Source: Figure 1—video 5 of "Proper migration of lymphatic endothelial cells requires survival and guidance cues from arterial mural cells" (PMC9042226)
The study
The authors film lymphatic endothelial cells in the trunk of living, anaesthetised zebrafish embryos, together with mural cells (the cells that sit around blood vessels), and test whether the two cell types affect each other. At this stage lymphatic endothelial cells are at the horizontal myoseptum, the midline region of the trunk, and later form the trunk lymphatic vessels.

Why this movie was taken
It is one of the example time-lapses of single lymphatic cells used for measurements of their movement. Confocal imaging, trunk, 2 days post fertilization, no drug or ablation mentioned. The caption does not give the line; the related figure uses pdgfrb:GAL4FF; UAS:GFP (green, strongest in mural cells but also in other tissues) and lyve1b:DsRed2 (grey/white, veins and lymphatics). Right panel: both channels merged. Left panel: apparently the lyve1b channel alone, inverted so signal is dark. The printed clock, read as h:min:s, runs from 00:00:00 to 12:42:25. No scale bar is visible.

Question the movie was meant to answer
How do the lyve1b-labelled cells behave over time, and what is their spatial relation to the pdgfrb-labelled cells?

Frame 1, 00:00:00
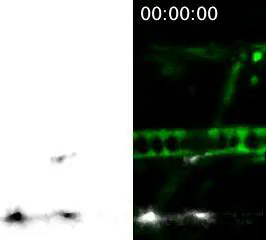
This is the zebrafish trunk while its first lymphatics are being built. Other work shows that lymphatic progenitors leave the posterior cardinal vein under Vegfc signalling and gather at the horizontal myoseptum; from about 2 days they leave it dorsally and ventrally along arterial intersegmental vessels [PMC6397306]. Mural cells gather on these arteries and not on the veins [PMC5289940], so they could offer migrating cells contact or guidance cues. The movie asks how one lymphatic cell moves and whether its path follows pdgfrb-labelled cells.

At the start, two lyve1b-rich cell bodies sit on a thin lyve1b-positive strand along the trunk. This strand is probably the parachordal lymphatic line at the myoseptum: it is too thin, and too close to the axial tissue dorsal to it, to be the broad cardinal vein. A third, small lyve1b-positive cell or cell fragment lies further dorsally, along the ventral edge of a pdgfrb-reporter band. That band encloses rounded unlabelled compartments and is probably non-mural axial tissue such as the floor plate, where pdgfrb is expressed earlier in development [PMC2892519]. Mural cells more likely form the oblique dorsal strand, which follows an intersegmental vessel's expected course; a fainter strand leads from the first cell body up to the band. One frame cannot show direction of movement.

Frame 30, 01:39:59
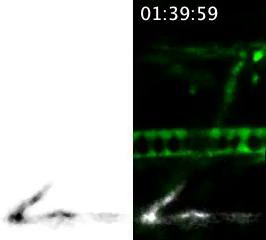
A lymphatic cell is starting to leave the myoseptum, sending a sprout dorsally from the parachordal strand, as these cells do in other work when they begin to build the dorsal trunk lymphatics [PMC6397306]. For the first 50 minutes its strongly labelled cell body only pushes out a short, upright bud. Between about 1 h and 1 h 40 the sprout turns obliquely and reaches nearly three times its 50-minute length, tapering to a leading tip while its base stays on the strand. Its new path overlaps the faint pdgfrb strand that was there before it, so it may be following an intersegmental vessel or its mural cells, though overlap alone shows neither contact nor guidance.

Meanwhile the small dorsal lyve1b cell at the band's edge fades to specks within about 50 minutes. It may have left the imaged depth, retracted or died; bleaching alone is unlikely because the cell body on the myoseptal strand stays bright. This leaves the new sprout as the cell to track. The parachordal strand itself is also changing, with faint lyve1b label appearing along it beyond the neighbouring cell.

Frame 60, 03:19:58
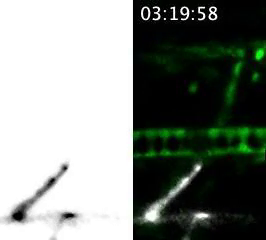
The sprout keeps climbing dorsally while still anchored in the parachordal strand at the myoseptum. It lengthens by about 60 per cent over these 100 minutes, slower than its first burst, and its tip stops just short of the ventral edge of the pdgfrb-reporter band. The shaft also fills in: a strongly lyve1b-labelled swelling, probably a cell body, moves up behind the tip, so the cell is probably advancing its bulk along the path its leading process opened. By about 2 h 55 the tapered tip has rounded into a small knob, which is brighter by 3 h 20; this could be cytoplasm accumulating at the front or the start of a pause.

The sprout stays nearly straight along the faint pdgfrb strand, supporting a pre-existing track, though a vessel and its mural cells could each supply it.

Further along the myoseptum, the neighbouring lyve1b-positive cell becomes compact while a thin process extends ventrally from it, visible by about 2 h. It may be a lymphatic cell setting out the other way, toward the future thoracic duct, or a remaining link to the vein below.

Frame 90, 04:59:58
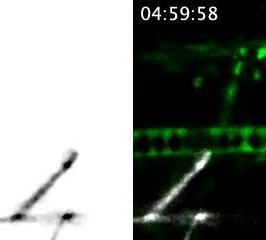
The sprout is moving its bulk off the parachordal strand and into its front, while the tip creeps up to the pdgfrb-reporter band. It lengthens by only about a fifth in 100 minutes, slower again than before, and its tip now overlaps the band's ventral edge. The small knob did not mark a full stop: by about 3 h 45 it has grown into a compact lyve1b-rich body, and a fainter, blunt front extends ahead of it. This is probably a cell body, possibly fed by the earlier mid-shaft swelling, behind a thin protrusive edge.

The base stays large until about 4 h 10, then shrinks and flattens along the strand, leaving a narrow neck by 5 h. That suggests cytoplasm or a trailing cell moving into the shaft, and perhaps preparation to detach, but the connection remains.

The pdgfrb-labelled strand dorsal to the band is still ahead of the tip, so contact with it is not yet in question. It is changing on its own: near its dorsal end the signal gathers into a compact, brighter cell while the band dims, as if a mural cell there is maturing before the sprout arrives. The neighbouring cell keeps its ventral process.

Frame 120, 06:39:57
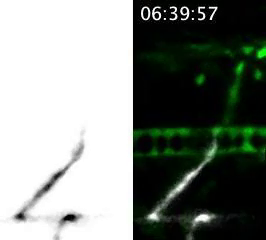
The sprout crosses the pdgfrb-reporter band and steers dorsally. Its tip creeps across the band until about 6 h 15; then a fine, faintly lyve1b-labelled process extends to the band's dorsal edge within 25 minutes. The front bends steeply as it crosses, much as intersegmental vessels bend where they pass from beside the notochord to beside the neural tube, so the sprout is probably still following that route. Its tip now points toward the foot of the dorsal pdgfrb strand, the likely mural cells, but a small gap remains and contact is not shown.

The compact body behind the tip disperses by about 5 h 50, so the earlier reading of a settled cell body there is doubtful. Label then gathers mid-shaft and the region behind the front thins, suggesting that cell bulk lags while a slender process explores. The base has lost about a third of its label but is still joined to the parachordal strand, so the cell has extended a long way dorsally without letting go of the myoseptum.

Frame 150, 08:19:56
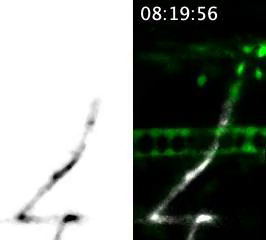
The sprout has reached the dorsal pdgfrb-labelled strand, probably mural cells along an arterial intersegmental vessel, closing the gap left in the previous note. Its tip creeps only slightly until about 7 h 05, then within 25 minutes the leading process extends along the strand's faint lower part. After that the tip nearly stalls, and by 8 h 20 its end is broader and blunter. The strand was there first and the sprout matches its angle, which strengthens the case for a shared track. Overlap in the image still cannot separate mural-cell contact from guidance by the vessel beneath.

The cell bulk follows more slowly: mid-shaft lyve1b label shifts dorsally and compacts just ventral to the pdgfrb-reporter band, while the shaft behind it thins. This is probably a cell body moving up behind a slender front.

The base remains joined to the parachordal strand. Leaving the myoseptum dorsally along this course is what lymphatic cells do in other work on their way to the dorsal longitudinal lymphatic [PMC6397306].

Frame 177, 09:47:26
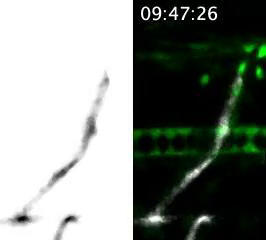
The sprout's front lengthens along the pdgfrb-labelled strand first, and the cell bulk follows. From 8 h 20 a faint lyve1b-labelled process extends dorsally within about 40 minutes, then almost stalls until 9 h 35 before edging on to just below a bright pdgfrb-labelled cell, probably a mural cell. That cell barely moves, so the sprout is coming to it. The two signals run closely parallel, which fits a shared intersegmental vessel, but direct contact remains unproven.

Behind the front, the lyve1b-rich mass moves up to the pdgfrb-reporter band and compacts at about 8 h 57. Between 9 h 10 and 9 h 35 a new swelling appears at the band's dorsal edge, while another remains along the oblique shaft. The mass may have divided into two cells, or one cell may have moved past a second already in the shaft; without a nuclear marker, redistributed cytoplasm is equally possible.

The shaft next to the myoseptum becomes thin and faint, suggesting that bulk has moved forward, yet it is still attached. The parachordal line is meanwhile thinning out: the faint lyve1b strand joining the sprout's base to the neighbouring cell loses most of its label between about 8 h 20 and 9 h 10, and that cell dims abruptly at the end of the interval.

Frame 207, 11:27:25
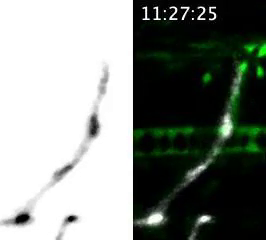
The sprout pauses beneath the bright pdgfrb-labelled cell, probably a mural cell, then probes past it. Its tip hovers or draws back slightly until about 11 h. By 11 h 27 a faint lyve1b-labelled process reaches just past that cell, which hardly moves, but it passes along the flank facing away from the strand rather than along it. The pdgfrb strand now lies mostly along one flank of the shaft, so the two look like neighbours on a shared route, probably an intersegmental vessel. This resembles a front probing and then re-extending, but whether the mural cell caused the pause is unknown.

The bulk has stopped climbing. One swelling rounds up at the band's dorsal edge while another stays on the oblique shaft. Their persistence for 100 minutes favours two cell bodies over passing cytoplasm, though not proof without a nuclear marker.

At the myoseptum, the base becomes rounder and more strongly labelled, possibly a parachordal cell gathering there, while the thin shaft stays attached. At about 10 h a bright body shows briefly on the neighbouring cell's ventral process, soon after that cell dimmed, which fits label or a cell body moving ventrally.

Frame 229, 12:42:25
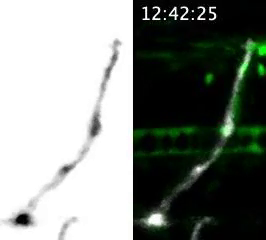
The sprout chooses one of two leading branches and reaches the dorsalmost pdgfrb-labelled cells. By 11 h 40 a second fine branch has grown along the pdgfrb strand past the bright mural-like cell, so the tip is forked: the earlier process points away from the strand and the new one follows it. Both are still visible at 12 h 05, but by 12 h 17 the off-strand branch is gone. The strand-side branch then lengthens to the dorsal pdgfrb-labelled cluster by 12 h 30 and becomes thicker and more strongly labelled, ending in a small, irregular tip. Keeping the branch nearest the strand is the best evidence so far for local guidance, though vessel endothelium could supply the cue as well as mural cells.

Both swellings hold position, so this advance is mostly protrusion, with some label redistributing into the front. The shaft near the myoseptum fills slightly and stays attached to a bright base. A long climb from the parachordal strand alongside the pdgfrb strand, without visible fusion, fits an intersegmental lymphatic vessel in the making, although no lymphatic-specific marker is shown.

The neighbouring parachordal cell loses most of its remaining label, leaving its thin ventral process, so the cells of this stretch of myoseptum are probably dispersing into vessels.

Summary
Zebrafish trunk lymphatics are built by endothelial cells that leave the cardinal vein under Vegfc signalling, gather at the horizontal myoseptum and, as known from other work, then migrate dorsally and ventrally along arterial intersegmental vessels [PMC6397306]. Here a lyve1b-positive sprout buds from what is probably the parachordal lymphatic strand at the myoseptum within the first hour and lengthens rapidly by 1 h 40. It slows as it climbs and reaches the ventral edge of the pdgfrb-reporter band, probably floor plate, by about 5 h. It then crosses the band and bends dorsally by 6 h 40.

From about 7 h 30 the front follows a pre-existing pdgfrb-labelled strand, probably mural cells on an arterial intersegmental vessel. A slender process leads and lyve1b-rich swellings follow. The front pauses below a bright mural-like cell, probes past it by 11 h 27, briefly forks, and reaches the dorsal pdgfrb-labelled cluster by 12 h 30. At the end the shaft is still joined to its base at the myoseptum, while the neighbouring parachordal cell, which has a ventral process, has lost most of its label.

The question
The movie answers this partly. It clearly shows the lyve1b-labelled sprout extending dorsally in bursts and pauses (03:19:58 to 12:42:25). The pdgfrb strand is already present at 00:00:00, and the sprout joins it after 06:39:57, then runs closely beside it at 09:47:26 and 12:42:25. The labelled mural-like cells barely move, and the bright one gains reporter signal before the sprout arrives, so the sprout comes to them.

Close alignment is therefore well supported, but direct contact and guidance are not. The intersegmental vessel is unlabelled and could supply the same track, and the ventral part of the route has only faint pdgfrb signal. In the study's companion movie of a lymphatic cell migrating without mural-cell interaction, the cell lingers near the band for more than five hours and then climbs well apart from the strand, so a close strand may aid the climb but is not essential to it. One cell of each kind cannot settle this; testing dependence would need mural-cell ablation and an arterial marker.

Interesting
1. The small lyve1b cell at the band's ventral edge at 00:00:00 fades to specks within about 50 minutes. It may have died, retracted or left the imaged depth. The loss of signal is clear, but its cause is unknown. Deeper stacks with a death reporter would distinguish these.

2. The front first probes past the bright mural-like cell on the side away from the strand, adds a strand-side branch by about 11 h 40, and then keeps only the strand-side one. This could be local selection by mural cells or vessel endothelium, perhaps through Cxcl12–Cxcr4 chemokine signalling. The retraction is fairly certain, but selection is a guess from one event. Many forks should be scored with and without ablation of that mural cell.

3. Two shaft swellings persist from 09:47:26 to the end while the base at the myoseptum becomes rounder and more strongly labelled by 12:42:25. The sprout may be a multicellular chain with another parachordal cell gathering to enter, rather than one lymphatic cell. Confidence is moderate for two cells and low for recruitment. A nuclear endothelial reporter, with Prox1 staining for lymphatic identity, would test this.

